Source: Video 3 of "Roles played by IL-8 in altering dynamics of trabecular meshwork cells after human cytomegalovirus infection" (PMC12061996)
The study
The authors culture primary human trabecular meshwork cells, from the tissue that drains fluid from the front of the eye, and test how human cytomegalovirus infection, the chemokines IL-8 and CCL2, and blockers of their receptors affect the cells.

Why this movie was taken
It is the IL-8 condition of a live-imaging set that also covers CCL2 and virus infection. Cells on fibronectin-coated 96-well plates were given IL-8 (10 ng/ml in the methods); as far as the label and text show, they are not infected. Red is SiR-actin, a live dye for actin. Single panel, fluorescence microscopy, 37°C, 5% CO2. The printed counter runs from 0 to 25 without a unit; it is probably hours, since the paper states imaging up to 24 hours after exposure. Frame interval not stated. Scale bar 50 µm.

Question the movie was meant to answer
How do the cells' movement, shape and actin-labelled edges behave over time in the presence of IL-8?

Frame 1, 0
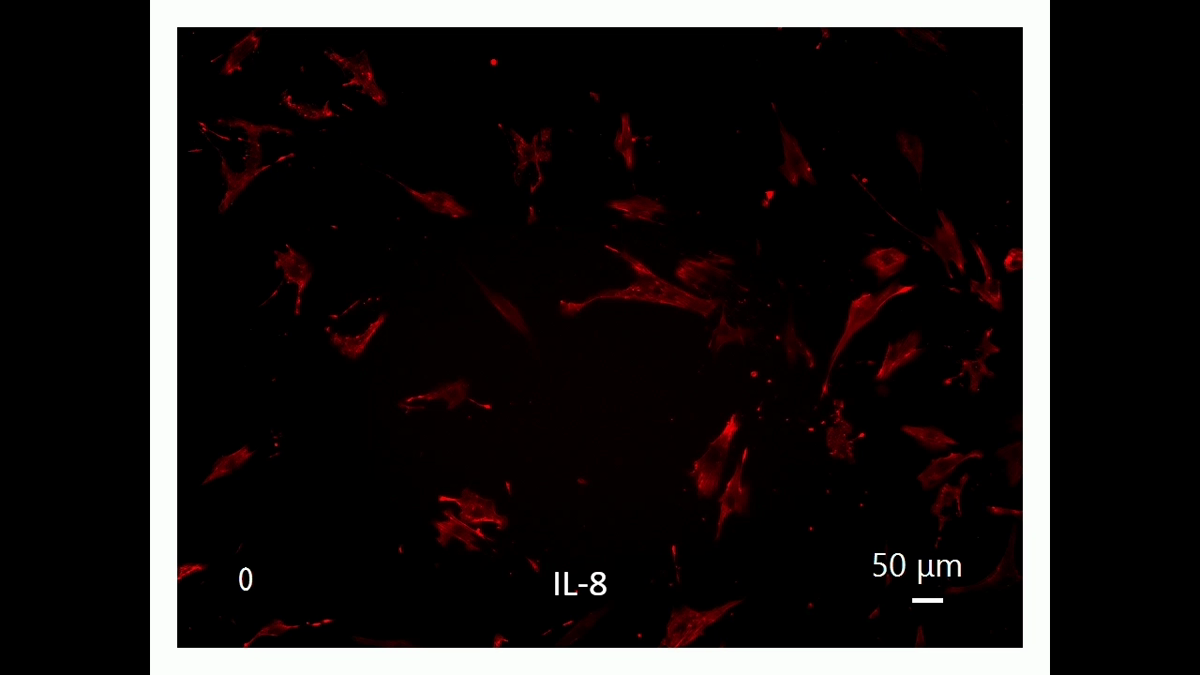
These are primary human trabecular meshwork cells, the contractile, phagocytic cells that cover the collagen beams of the eye's drainage tissue. In the eye, their actomyosin tone and grip on matrix help set resistance to aqueous outflow, and so eye pressure. Here they sit on fibronectin, which integrins bind to link the matrix to actin. IL-8 is known to act through CXCR1 and CXCR2, G-protein-coupled receptors that in other cells feed PI3K, Rac and Rho signalling to drive protrusion and contraction. The movie asks whether cells bathed in IL-8 change their shape, edges or movement. SiR-actin, derived from an F-actin-binding drug, reports filamentous actin and may itself slightly stabilise it.

At the start the cells are attached, sparse and mostly separate, so many have free edges and room to migrate. Many are spindle-shaped and polarised, with F-actin concentrated at one or both tips; one long cell tapers into a thin process that is probably a trailing tail. Others are ragged, with thin, beaded, actin-rich extensions that could be retraction fibres or new protrusions; only motion will tell. The mixture predates any visible response, so it cannot yet be credited to IL-8.

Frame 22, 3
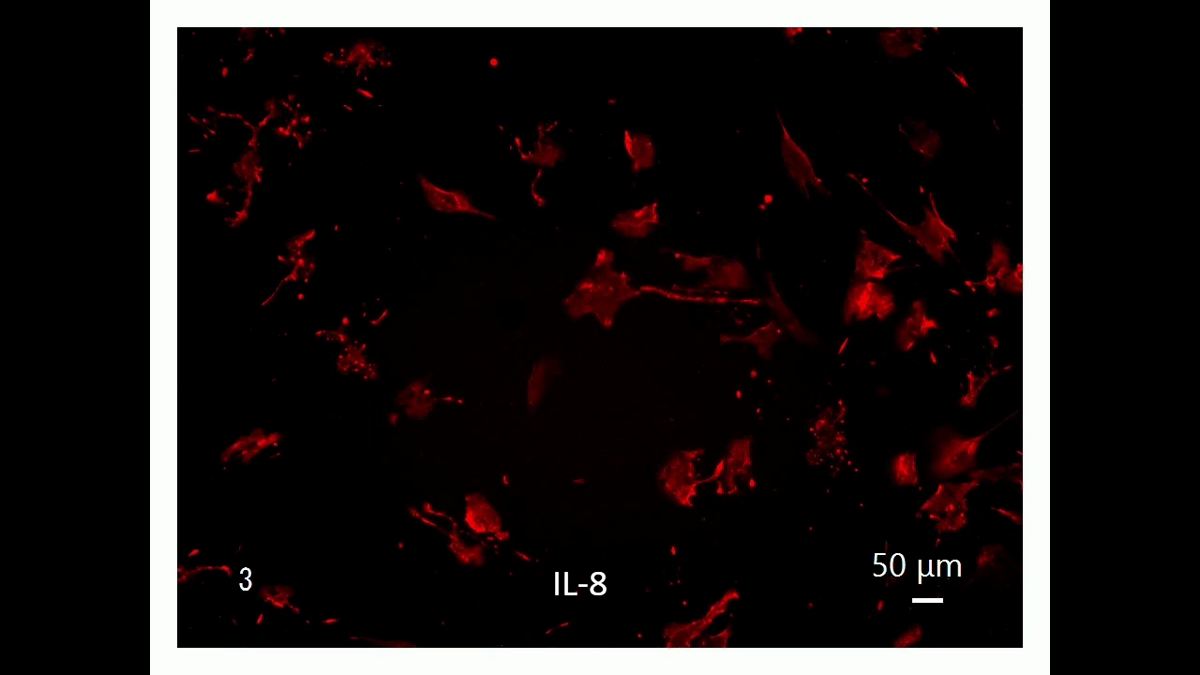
Contraction and loss of grip now outweigh spreading in many cells. Spindles shorten into compact, ragged bodies, probably because actomyosin pulls harder than some adhesions can hold; the clearly elongated share of cells falls from nearly half to about a quarter by clocks 1 to 3. The long tapered cell keeps its stretched form until about clock 2, then recoils abruptly and leaves an actin-rich fragment along the path of its lower end. The large central cell gathers its body at one end, still tethered by a long process. Their brighter actin could partly reflect thicker, bunched cells or continuing dye uptake rather than new filament assembly.

Several already ragged cells break into beaded strands and dots, favouring retraction fibres over new protrusions; cell death is also possible. Not all cells collapse: one spindle compacts and re-extends with its narrow tail on the opposite side, suggesting reversed polarity, while others stay elongated.

IL-8 receptor signalling through Rho could drive this contraction, but cells filmed in medium alone lose elongated forms just as early and as far, so light, dye or handling stress explains it without IL-8.

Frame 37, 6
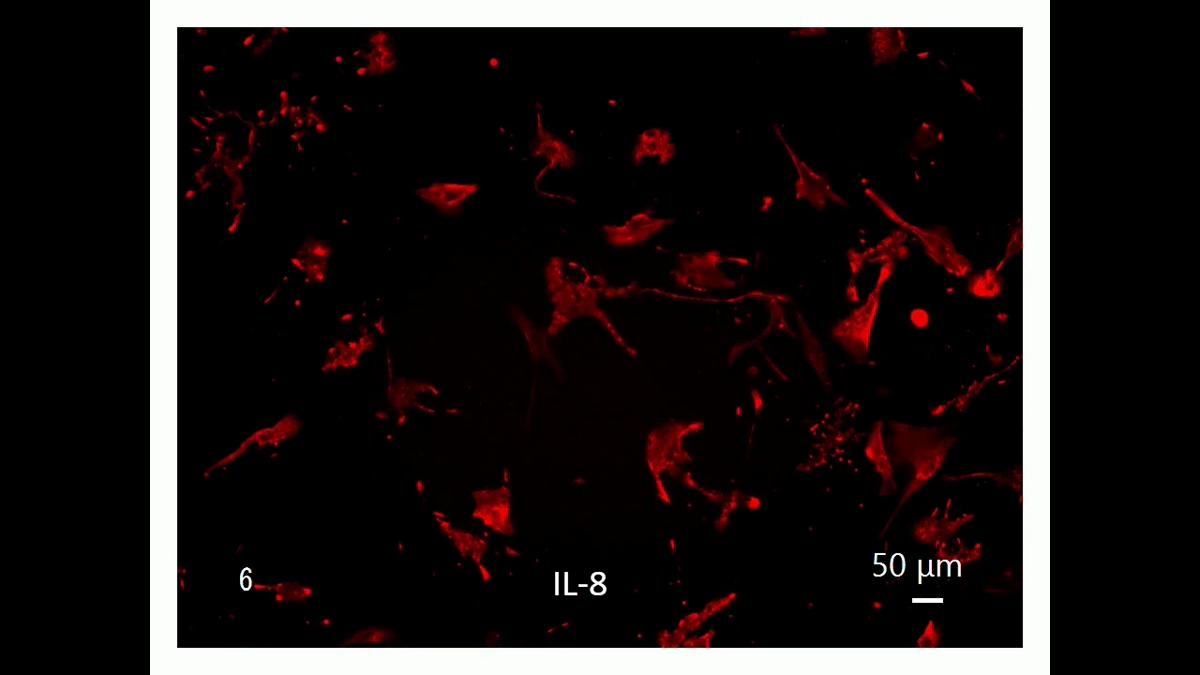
Protrusion has returned alongside contraction, so the earlier shortening was not a one-way collapse; cells are cycling between gripping, pulling and letting go. The compact cell on the left stretches back into a spindle. The large central cell pushes out new arms, and its long tether lengthens at both ends: the body has slid about 50 µm away since clock 3 while the far tip reaches some 40 µm further, so the tether is probably growing as well as being drawn out. Near the right edge, a cell spreads a broad, faint lamella on one side, then draws the other into a thin tail. This suggests front-rear polarity, probably Rac-driven actin assembly at the front and Rho-driven pulling behind.

Neighbours diverge. Of two touching cells, the lower elongates while the upper thins into beaded strands. A nearby cell stays spread until about clock 5, then rounds into a bright ball by clock 6; mitotic rounding, detachment or death could each explain this. One beaded patch barely moves, like a dead cell or abandoned adhesions, but a ragged cell on the left regathers into a compact body, so raggedness alone does not mean death. Such variety argues against a uniform IL-8 response.

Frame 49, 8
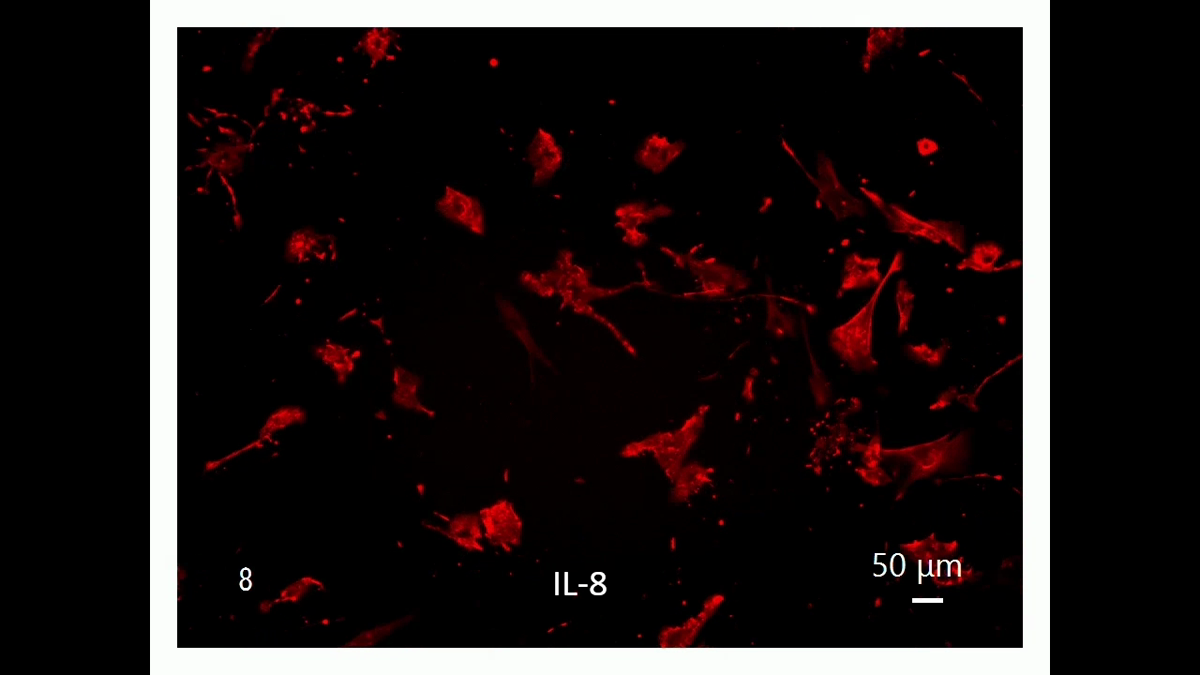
At least one cell is probably dividing. The bright ball near the right edge is replaced by two small, adjacent bodies by clock 7, and by clock 8 these have separated and are flattening, one already elongated. This favours mitotic rounding over death or detachment, although without a DNA marker chromosome segregation is unseen. Daughters usually re-spread by re-forming integrin adhesions. A second division may be under way beside the broad-lamella cell: the narrow cell there rounds up into a bright teardrop on a thread by clock 7, then gives two small, touching bodies by clock 8. Another cell, toward the upper right, shrinks from a faint, spread form into a small, bright ring by clock 8; its fate is open.

Elsewhere, the grip-and-release cycle continues. The beaded cell above the long-armed spindle regathers into a compact body, so its strands were reversible retraction, not disintegration. The broad cell loses its thin tail in the same step, probably through rear adhesion release. The stationary beaded patch stays unrecovered. Division and recovery argue against general toxicity, and cells in medium alone also divide and recover, so neither needs IL-8.

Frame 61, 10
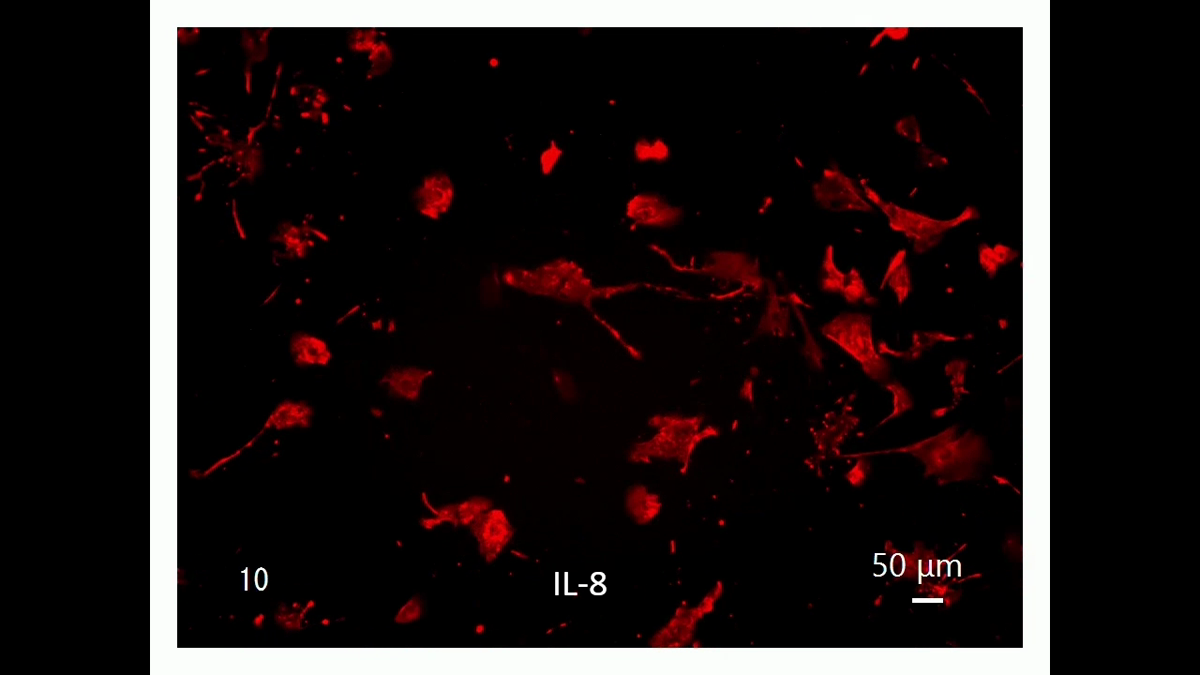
Cell division probably continues while other cells migrate. The bright ring-like body left open earlier becomes two dim lobes joined by a brighter middle at clock 9, and these have drawn apart to touching tips by clock 10, which fits mitosis followed by daughters re-spreading. The two pieces of the rounded narrow cell also lie apart by clock 9, on either side of the beaded patch. Two more cells, one upper central and one at the right edge, become bright and two-lobed by clock 10. This suggests cytokinesis, where an actomyosin ring pinches the cell, but blebbing or contraction could look similar; separation and re-spreading would decide.

The long-armed spindle shows rear release: its arm thins and bows by clock 9, then is gone by clock 10, leaving a compact body that tapers the opposite way. The broad-lamella cell leaves its neighbour and draws a thin, taut tail ending at the beaded patch, probably because its rear adhesions hold as its front advances. The touching pair below centre separates and its lower member rounds. The patch itself remains unrecovered. None of this isolates an IL-8 effect.

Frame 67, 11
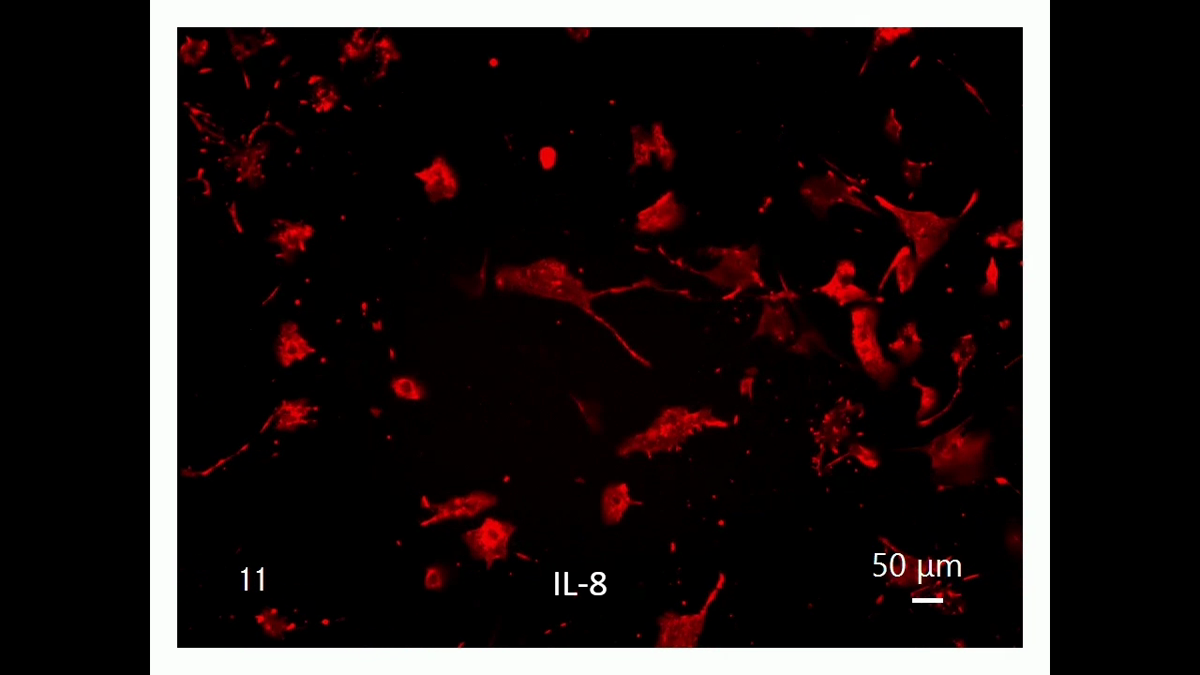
The upper central two-lobed cell now looks like a completed division: its halves have become two dimmer, ragged bodies side by side, as expected if daughters rebuild adhesions and flatten after cytokinesis. The two-lobed cell at the right edge remains unresolved, because several small bodies now lie there and their parentage is unclear. A small, irregular cell left of the new pair tightens into a smooth, bright ball; it may be entering mitosis, but detachment or death is equally open.

Tails are being cut loose. The spindle on the left, which had trailed one long tail since clock 6, parts from it and leaves a strand about 110 µm long still anchored to the substrate. The broad-lamella cell loses most of the taut tail that reached the beaded patch, and its body narrows. In both, rear adhesions or the tail itself probably failed under actomyosin tension. Beside the unchanged patch, a small cell extends a thin process. Below centre, the large ragged cell draws out into a spindle, while a faint, spread cell on the left shrinks into a compact ring. The central cell keeps its long arms, so release depends on each cell's own adhesions rather than a synchronised response to IL-8.

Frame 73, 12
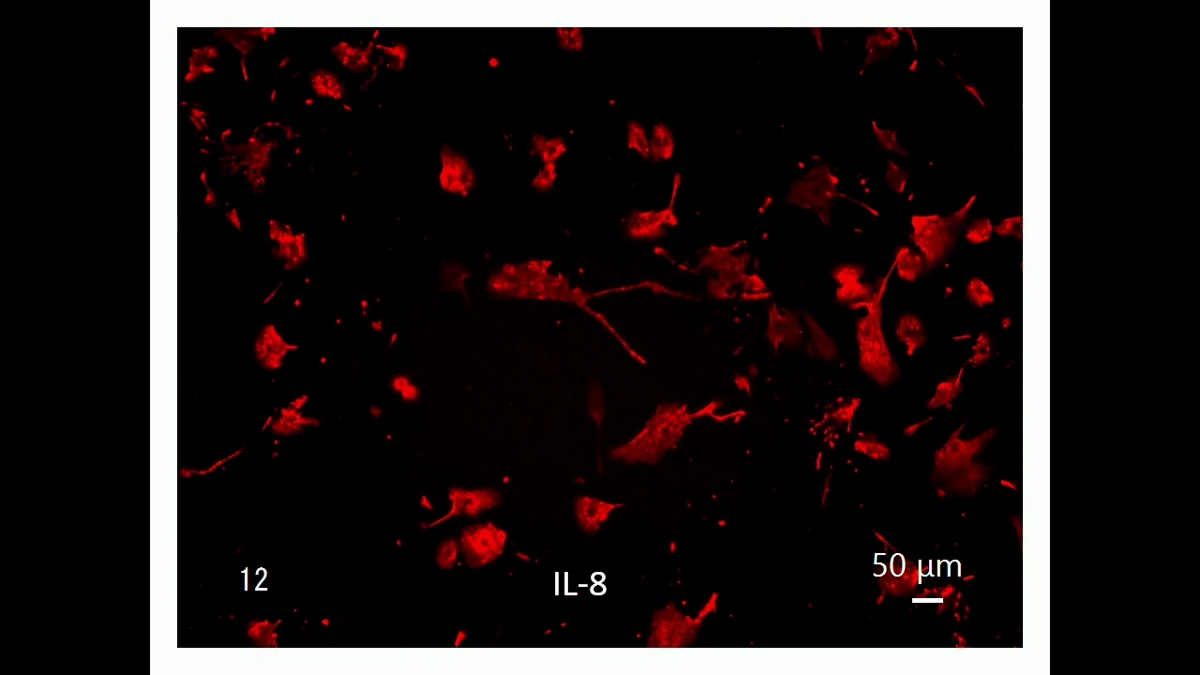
Another division is probably finishing: the smooth, bright ball left open at clock 11 has become two adjoining ragged bodies, favouring mitotic rounding over death. The earlier upper central pair now has a clear gap between its members, strengthening the case for daughters. A small ring-like cell left of centre becomes two bright lobes, possibly early cytokinesis, though blebbing remains possible.

Migrating cells renew their polarity. The triangular cell at upper right loses one arm and shifts its body toward the arm that holds, as expected when actomyosin tension breaks the weaker adhesions. Below it, the thick cell that dropped its long arm by clock 10 is joined again to the neighbour on that side by a thin process. The neighbour already trailed this thread at clock 11, along the course of the old arm, so the link may be shared or reused rather than a wholly new protrusion. The spindle below centre widens at one end and narrows to a forked tail.

The beaded patch loses more of its faint central actin, making death or abandoned remnants likelier than recovery. The central cell's arms hold, so responses remain cell-specific.

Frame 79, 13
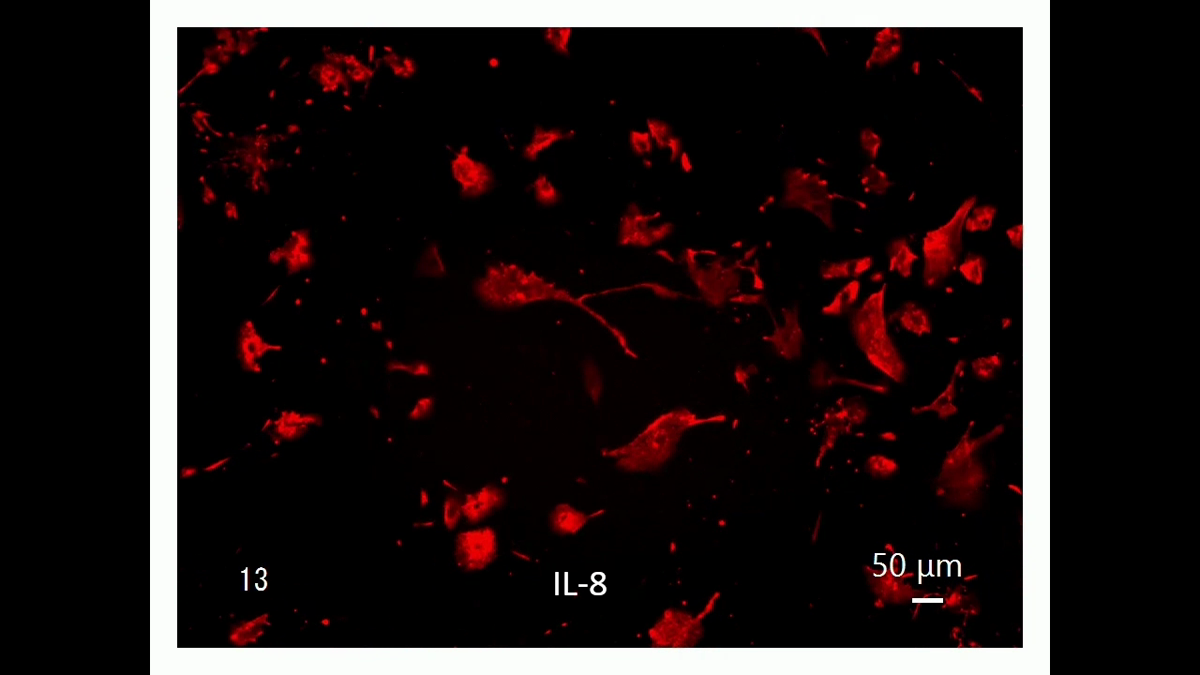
Two more divisions are probably finishing. The two bright lobes left of centre have become separate, elongated bodies, favouring cytokinesis over blebbing. The bright, lobed cell beside the thick elongated cell is likewise replaced by two narrow bodies with a gap between them. Both pairs are already elongating, as expected if daughters are rebuilding adhesions. The pair that came from the smooth ball moves further apart, and its upper member becomes a spindle.

Protrusions are being tested and withdrawn. The thick cell has lost the process linking it to its neighbour and is now a smooth crescent, so that contact was short-lived. The triangular cell narrows along its holding arm, while the spindle below centre reduces its forked tail to a single one, probably by releasing weaker adhesions. A faint cell above the beaded patch draws out a long process.

Faint actin returns within the patch beside a longer strand. This weakens the case for death made at clock 12, although a neighbour moving in is possible. The central cell keeps both arms, but its body slides about 30 µm further from their anchored ends, so the arms are acting as trailing tethers.

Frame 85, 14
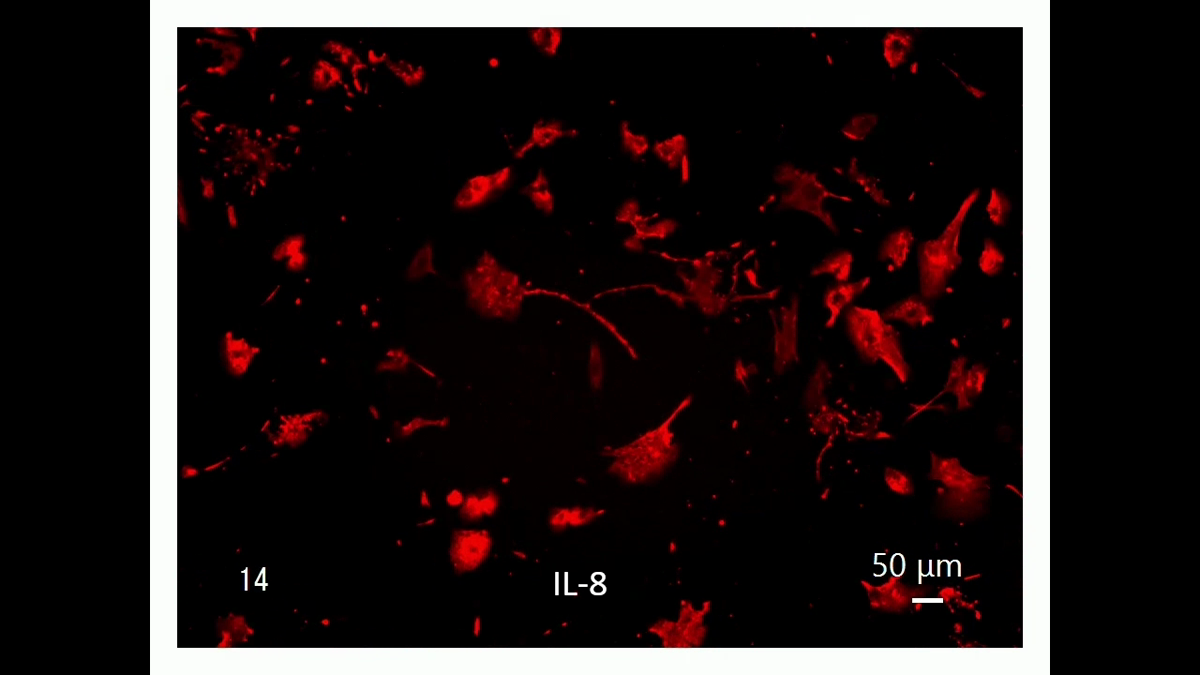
The central cell continues its slow leftward crawl and now outruns its long arms. Its body rounds up and shifts another 30 µm or so while the far ends stay anchored, leaving the near stretch as a thin, beaded strand. Since clock 3 the body has travelled about 170 µm in one direction, so this is sustained migration with the rear still tethered rather than a sudden retreat. The spindle below centre loses its opposite taper and broadens there, with one process left, and the crescent-shaped cell widens at one end and tapers at the other; both suggest renewed front-rear polarity.

The daughters left of centre move further apart and each extends a process, strengthening the case for division. A rounded cell below centre becomes bright and two-lobed, and a slender neighbour to its left becomes a smooth ball; mitosis is possible in both, but so is simple contraction.

The beaded patch breaks into scattered dots and strands, so the actin return at clock 13 was not lasting recovery. The faint neighbour beside it has lost its long process. Cells in medium alone also trail long tethers, so these need not depend on IL-8.

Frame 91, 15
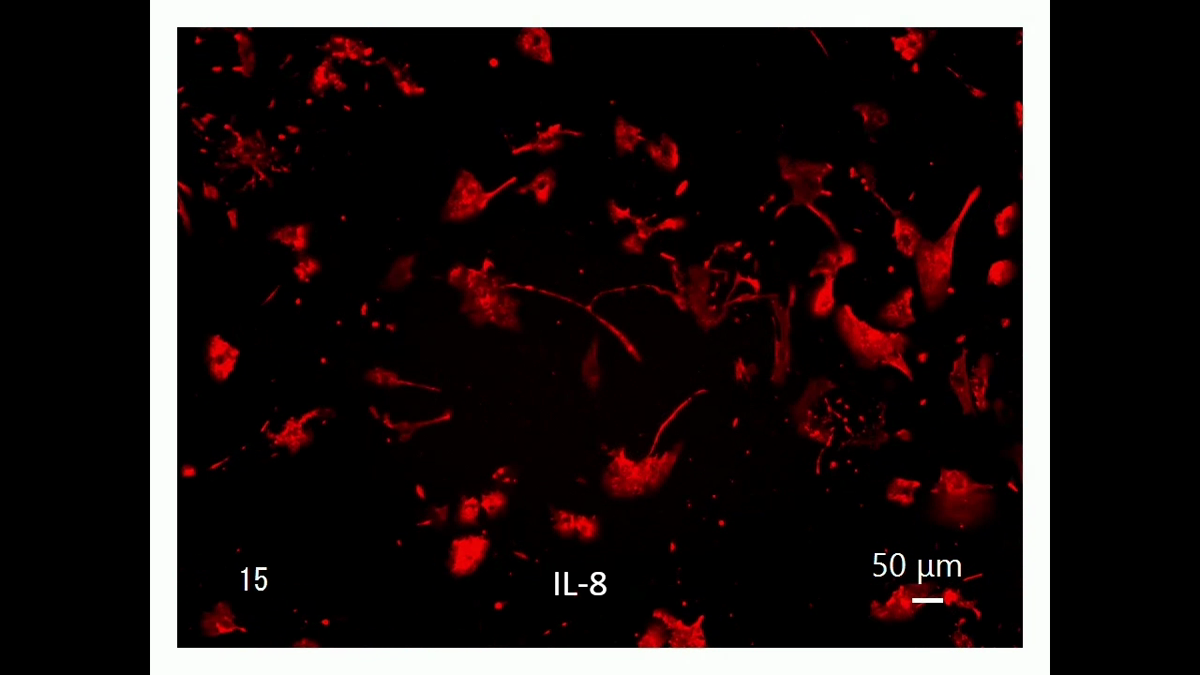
Cells are now pulling their bodies forward while their rears stay attached, as in persistent migration. The spindle below centre shifts its broad body another 30 µm or so away from its single process, which becomes a long, thin, bowed strand. Its far end also reaches slightly further, so some outgrowth is possible. The crescent-shaped cell broadens along one side and narrows its opposite end to a short tail, and a triangular cell left of upper centre draws out a taut process that reaches a neighbour, one of the daughters from the clock 11 ball. All three fit actin assembly along a wide front with actomyosin tension on anchored rears.

The two-lobed cell below centre is now two bodies still in contact, favouring cytokinesis. The smooth ball beside it gives way to faint, thin material, as re-spreading would, though daughters are not clear. A bright, lobed cell in the lower-left cluster also resolves into two bodies.

The faint neighbour spreads onto the beaded patch, so the patch's brief actin return at clock 13 may have been this cell's. The central cell's arms still hold as its body edge grows ragged.

